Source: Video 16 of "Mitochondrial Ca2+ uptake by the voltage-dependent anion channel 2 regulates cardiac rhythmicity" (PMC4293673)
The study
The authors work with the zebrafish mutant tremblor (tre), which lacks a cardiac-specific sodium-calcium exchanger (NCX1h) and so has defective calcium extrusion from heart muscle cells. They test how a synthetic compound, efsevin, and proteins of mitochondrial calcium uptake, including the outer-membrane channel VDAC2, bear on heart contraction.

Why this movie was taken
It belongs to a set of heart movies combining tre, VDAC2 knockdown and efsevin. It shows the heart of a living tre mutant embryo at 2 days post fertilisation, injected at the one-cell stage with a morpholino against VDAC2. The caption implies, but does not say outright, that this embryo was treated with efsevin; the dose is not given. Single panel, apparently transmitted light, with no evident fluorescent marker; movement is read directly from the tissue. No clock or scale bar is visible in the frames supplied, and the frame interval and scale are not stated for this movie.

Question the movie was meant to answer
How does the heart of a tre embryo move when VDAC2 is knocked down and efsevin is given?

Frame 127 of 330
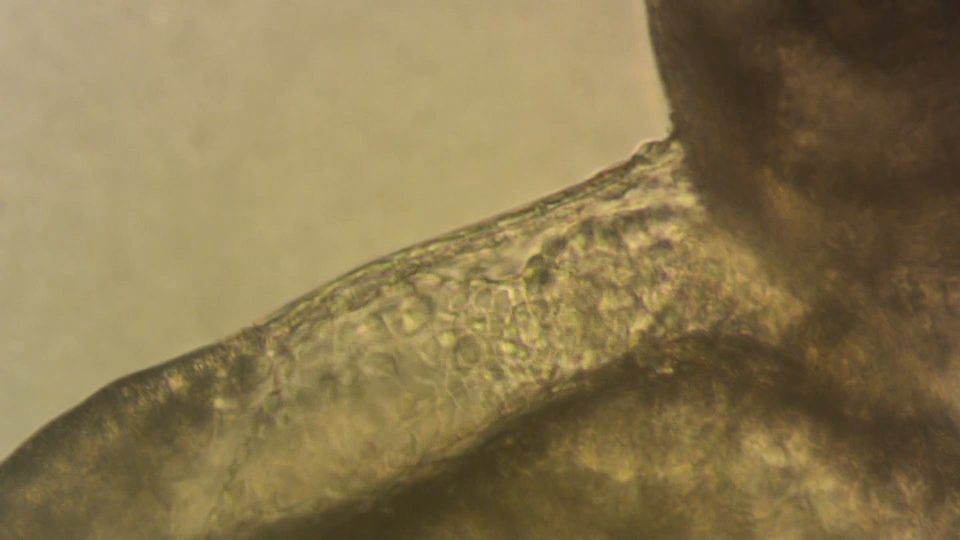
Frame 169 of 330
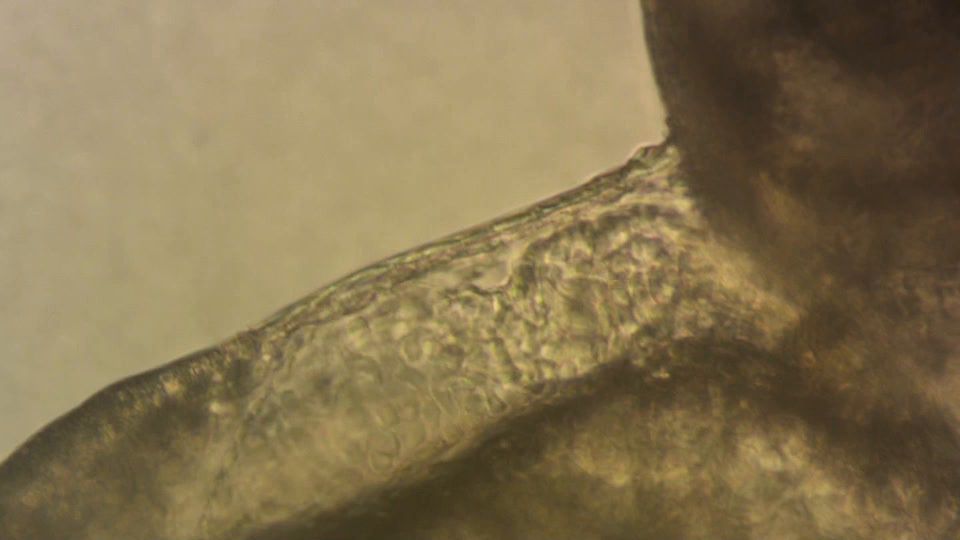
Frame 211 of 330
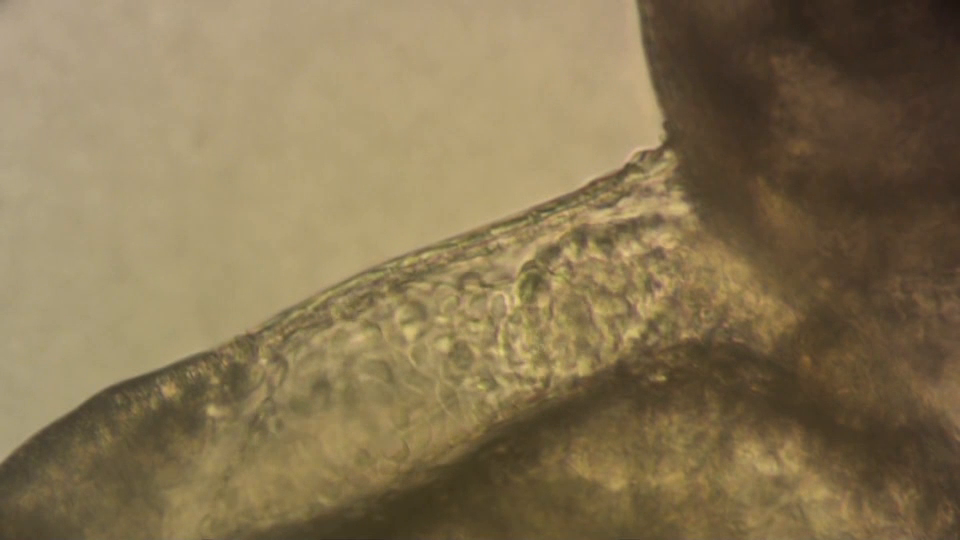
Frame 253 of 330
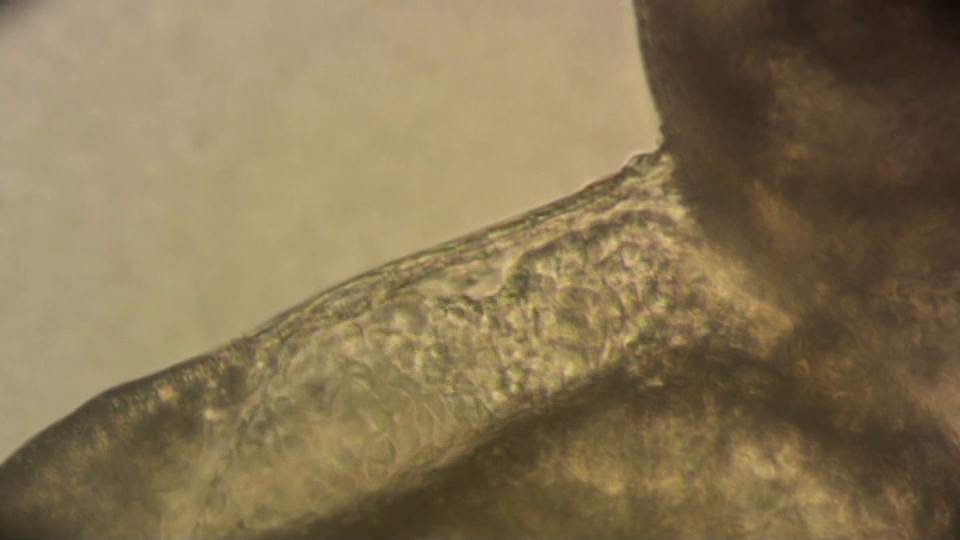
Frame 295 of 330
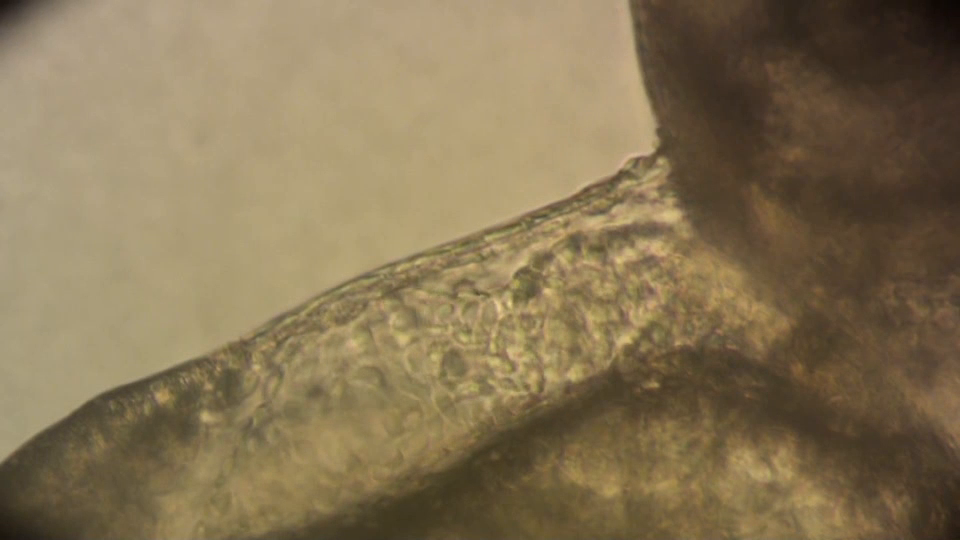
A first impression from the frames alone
The head-side wall turns scalloped after it has shortened, possibly marking relaxation without filling. Seen: just after the inward snap the outer wall is a fairly smooth dark band (frames 104, 189, 273). Regular bumps appear along it later (about frames 123-151, 207-236 and 301-320) while it is still mostly drawn in, and they fade when it swells before the next beat (frames 169, 253). Inference: a contracting wall under tension may stay smooth, whereas relaxed cardiomyocytes that have not been stretched may round up and protrude. If so, relaxation starts well before the wall moves outward, and the long drawn-in phase owes more to poor filling than to slow calcium clearance without NCX1h. A change of focal plane is the main alternative.

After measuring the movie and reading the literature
Heart wall turns bumpy before fully re-expanding
In one slowly beating mutant fish heart, cell-sized light and dark bumps appeared along the wall early in its outward return in 4 of 4 beats, but the tissue also came into sharper view at that moment, so the movie cannot say whether the muscle had relaxed before it refilled.

What cannot be decided comes first. The movie holds one embryo, one focal plane and four beats, with no calcium, tension, volume or depth. The claim that cells have relaxed before they refill, and that filling rather than calcium clearance limits the beat, is therefore untested.

What is seen is real. After correcting a rigid drift, I traced the wall and measured cell-scale brightness along it. In 4 of 4 beats this texture rises after the inward snap, two- to fourfold in the proximal half and 1.45- to 3-fold at the head end, against at most 1.44-fold in skin and neighbouring tissue. The pattern returns to the same places each beat (0.93-0.97). Only the proximal part shows a true ripple of the outline. At the head end it is texture within the band, and it does not clearly fade on swelling, contrary to the description.

Timing partly favours the first reader. The wall is not one piece: the proximal part starts back out soon after its inward peak, while the head end stays in. At the head end the bumps peak when only 5-22% of the excursion is recovered, in 4 of 4 beats. Over the proximal and middle wall they peak at 72-76% recovery. I first concluded that movement leads the bumps, but that compared unequal thresholds. At matched thresholds bumps are later than the wall in 0 of 4 beats; in the outermost layer they lead by 0-4 frames at the low thresholds.

The main objection is optical. The wall's edge and deeper heart texture sharpen at the same time, in 4 of 4 beats, so the heart may be returning to the focal plane, or a thick contracted wall may be thinning so that its cells separate in projection. Focus alone does not explain the proximal fade: swollen, the edge is sharper still and the bumps are gone. I favour reduced overlap plus some focus change, followed by stretch, as inference.

None of the four other movies opened could be measured in the same way. By eye, texture also appears on expansion in wild type with the VDAC2 morpholino, so nothing here marks the mutant.

In the passages and figures I viewed, including Fig 4E for this experiment, the source paper does not report it. The nearest paper opened describes wall-layer thickening in systole and elastic re-expansion in embryonic hearts. Membrane and calcium reporters imaged in several planes would decide it. Interest is low.

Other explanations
1. Pure movement through a fixed focal plane, no shape change: about 20%. For: edge and deep texture sharpen with the bumps in 4 of 4 beats. Against: the proximal fade, where bump strength correlates -0.88 and -0.81 with edge sharpness in beats 1 and 2 (-0.33 and 0.79 in beats 3 and 4; beat 4 is cut off by the end of the movie).
2. First reader: relaxed but unfilled cells round up before the wall moves out: about 15%. For: the head end is only 5-22% recovered at its bump peak in 4 of 4 beats, and bumps slightly lead the wall elsewhere. Against: concurrent sharpening, no head-end outline scallop, no clear head-end fade on swelling. The step to 'poor filling rather than slow calcium clearance' has no measurement behind it.
3. Microscope refocus, drift, compression or motion blur: about 2%. Control tissue changes by at most 1.44-fold; the nearly still drawn-in wall at frames 107-116 shows no bumps.
4. Disordered cell-by-cell contraction: about 3%. The pattern repeats from beat to beat (0.93-0.97).

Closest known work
Nearest, PMC6463132 (opened at passages): in tubular embryonic hearts the jelly layer thickens in systole and thins in diastole, and elastic recoil can re-expand even blood-emptied hearts. Same: reshaping of wall layers within a beat, and re-expansion that need not depend on filling. Differs: mostly chick, about jelly, no scalloped myocardial cells in the passages read. What is left as new is only the timed appearance of cell-scale texture in this one mutant heart.
PMC2291041 (opened at passages): brightfield edge detection of ventricular wall velocity in wild type at 2-5 dpf; no cell texture.
PMC8771564 (opened at passages): calcium and contraction measured together in larvae; a prolonged relaxation phase with caffeine. This is the kind of measurement needed; no NCX mutant or wall texture in the passages read.
PMC13106787 (title and opening only): cardiomyocyte shape in chamber curvatures over development, not within a beat.

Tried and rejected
My own earlier conclusion, that relaxation movement comes before the bumps, was rejected: it compared unequal thresholds, and the matched test reversed it. My earlier statement that the head end shows the change only in its outermost pixels was also dropped: with the peak sought after the snap it appears in all three depth windows. Phase correlation of a corner gave a false shift, replaced by template tracking. The first edge script failed and was rewritten. Whole-wall edge roughness was rejected because a tracker step dominates it. Early-to-bump profile matches (0.44-0.75) lay at the search limit and are not used. The 14.2-frame period of movie 15 was not pursued. Tests that cannot be run here: calcium, tension, chamber volume, three-dimensional shape.

